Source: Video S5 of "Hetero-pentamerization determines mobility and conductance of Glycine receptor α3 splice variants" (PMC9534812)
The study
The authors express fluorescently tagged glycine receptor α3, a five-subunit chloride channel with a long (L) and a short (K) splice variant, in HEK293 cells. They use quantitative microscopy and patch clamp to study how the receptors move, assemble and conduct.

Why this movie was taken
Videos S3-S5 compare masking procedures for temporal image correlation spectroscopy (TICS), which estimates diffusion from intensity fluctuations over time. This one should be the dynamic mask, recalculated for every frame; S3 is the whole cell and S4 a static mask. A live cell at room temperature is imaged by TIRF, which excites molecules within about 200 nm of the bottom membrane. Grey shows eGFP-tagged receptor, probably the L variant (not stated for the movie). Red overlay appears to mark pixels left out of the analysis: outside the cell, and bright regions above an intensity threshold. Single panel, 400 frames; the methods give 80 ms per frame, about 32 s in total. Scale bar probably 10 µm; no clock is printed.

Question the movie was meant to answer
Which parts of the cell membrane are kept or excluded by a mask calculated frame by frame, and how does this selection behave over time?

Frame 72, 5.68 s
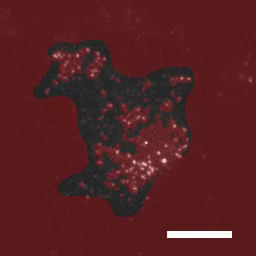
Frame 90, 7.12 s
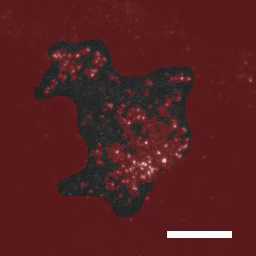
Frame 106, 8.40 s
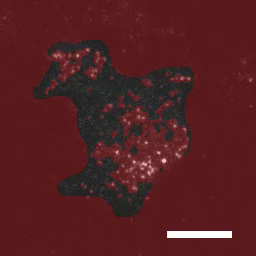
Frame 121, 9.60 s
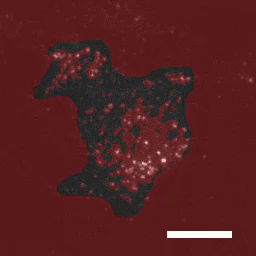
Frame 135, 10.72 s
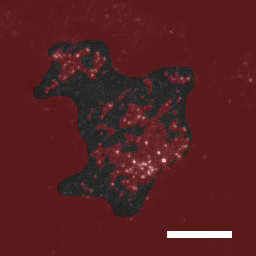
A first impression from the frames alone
A receptor-poor pocket about 2 µm wide keeps its place for most of the movie while its walls flicker. The pocket is repeatedly enclosed, opened toward either side and re-enclosed at one site (for example 7.12, 9.60, 13.68, 16.80, 26.88 and 31.92 s). Its core fills briefly at about 21 s and then reopens. Fixed position with changing walls is more than threshold noise gives. With diffusion near 0.1 µm²/s, the value quoted in the notes, an unrestricted surface deficit of this width should blur within several seconds to about ten. Persistence therefore suggests an excluding domain, locally lifted membrane, or an ER gap. The brief filling matters because it shows the deficit is not absolute.

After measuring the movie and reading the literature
Fixed dim pocket, ordinary level, threshold-made walls
In the one cell filmed, a fixed dip in receptor fluorescence is real, but it is about as bright as most of the cell, is open to neighbouring dim membrane in about two-thirds of frames, and its flickering walls are reproduced by applying a threshold to an unchanging picture plus noise.

What cannot be tested comes first. No second TIRF cell, membrane dye, ER or actin marker, or bleaching is available, so the cause of this pocket remains unknown; everything below is one pocket in one cell. S3 and S4 are the same recording, not replicates.

The pocket is real. In S3, which has no inner mask, a 1.7-µm patch at x=135, y=131 averages 45.4 grey against 50.1 in the surrounding ring, and is darker in 99.8% of frames. It is the deepest local dip in the averaged diffuse layer and among the three deepest in 7 of 8 time windows.

It is not receptor-poor by the cell's own standard: the flank is 44.3 and the spot-free membrane 45.0. It is ordinary-level membrane beside a brighter zone, behind a partial rim (ridge 48.4). The mask leaves it open to the flank in 66% of frames; enclosures have a median of two frames. The authors' time-averaged mask keeps it and leaves it joined.

The walls need no biology. I froze the mean image, added noise from eight other places, and applied a rebuilt mask. The frozen pocket was enclosed in 27-39% of frames with 87-126 changes of state; the movie gives 34% and 104, and the rebuilt mask on real frames 25% and 86. Brightness-matched pixels agree, apart from slightly more masking near the pocket at 49-51 grey.

The partial filling at 20-24 s is a true signal change: it exceeds all eight frozen controls, narrowly (3.25 against at most 3.18). It is not unusual, since 12% of 50 control discs change as much, and the core is never completely masked.

The diffusion argument has force: at 0.057 µm²/s a free deficit should fade in seconds. But the diffuse layer elsewhere is just as static, r=0.46-0.73 between windows with the pocket excluded, also with wider margins around bright spots. The question is therefore general unevenness, a known confound of basal TIRF, and an excluding domain here is not shown.

Fluctuations give no dimmer movers in the pocket (ratio 1.15 to the eastern zone, 1.02-1.30), which leans against simple lifting and, for fairness, leaves fewer receptors possible. Compression, the assumed offset and site scatter make this weak.

The source paper describes the masks, not the gap; Fig. 2F appears to show it open (by eye). Fig. S4C could not be viewed. I score it low: a real but ordinary dip made conspicuous by a threshold.

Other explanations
1. Receptor-excluding domain (actin, adhesion, ER contact): 0.10. FOR: fixed, deepest local dip, partial rim; TICS D 0.057 µm²/s for L would blur a free 0.87-µm-radius deficit in seconds (inference); apparent brightness per mover not reduced. AGAINST: core level equals flank; the whole layer is as persistent; core gains signal at 20-24 s. Needs markers and bleaching: not possible here.
2. Locally lifted membrane: 0.15. FOR: TIRF-dark zones in basal membrane are documented. AGAINST: pure lift predicts brightness falling with signal (ratio 0.52), measured pocket / eastern bright zone 1.15 (95% 1.02-1.30; 0.93-1.56 over offsets 37-40). Weak: compressed video, assumed offset, ordinary same-signal sites spread 0.84-1.22, and no known height change to validate the test. Needs a membrane dye: not possible.
3. Gap beside an intracellular or ER fluorescent zone: 0.25, overlapping the best explanation. FOR: brightness falls cell-wide as diffuse signal rises, 1.21 to 0.74. AGAINST: if all extra signal were static the ratio would be near 1.9 (inference), not 1.15. Needs an ER marker.
4. The dip itself is noise or codec: below 0.03. Present for 32 s across keyframe jumps and in S3, S4 and S5, which share one recording.
5. Drift: below 0.02, at most 0.15 px. Bleaching or focus cannot be excluded from the flat cell mean, because the authors subtract frame means, but a global change does not make a local dip.

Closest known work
Nearest opened: PMC11217499 (passages read). Same: basal TIRF shows uneven membrane amount/height, making random proteins look clustered and leaving localisation-free zones. Differs: CD59 and transferrin receptor, single-molecule localisation, with a membrane dye; no glycine receptor and no frame-by-frame mask. What is left as new is only this one example, followed for 32 s, and the demonstration that thresholding makes its walls flicker.
PMC9534812 (source, opened): masks show the gap; not described in passages read.
PMC7443568 (passages read): basal and apical topography explains spread in diffusion readings; no persistent pocket.
PMC13113970 (not opened, opening text only): cortical actin and fibre-like GPI-anchored protein patterns; different shape and protein.

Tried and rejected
No dip in the time average: rejected. Wall dynamics beyond threshold noise: rejected by static null, 8 of 8 noise sources comparable, and by brightness matching, with small deviations at 49-51 and 55. Fill as pure noise: not supported, 0 of 8 nulls reached 3.25. Fill as unusual: not supported, 12% of 50 discs reach it. Persistence unique to the pocket: rejected. Pocket as a completely open bay: also not supported, a partial rim exists. Drift: rejected. Fluctuation brightness as a test of height: inconclusive. Replication in another cell, Fig. S4C images: not available.

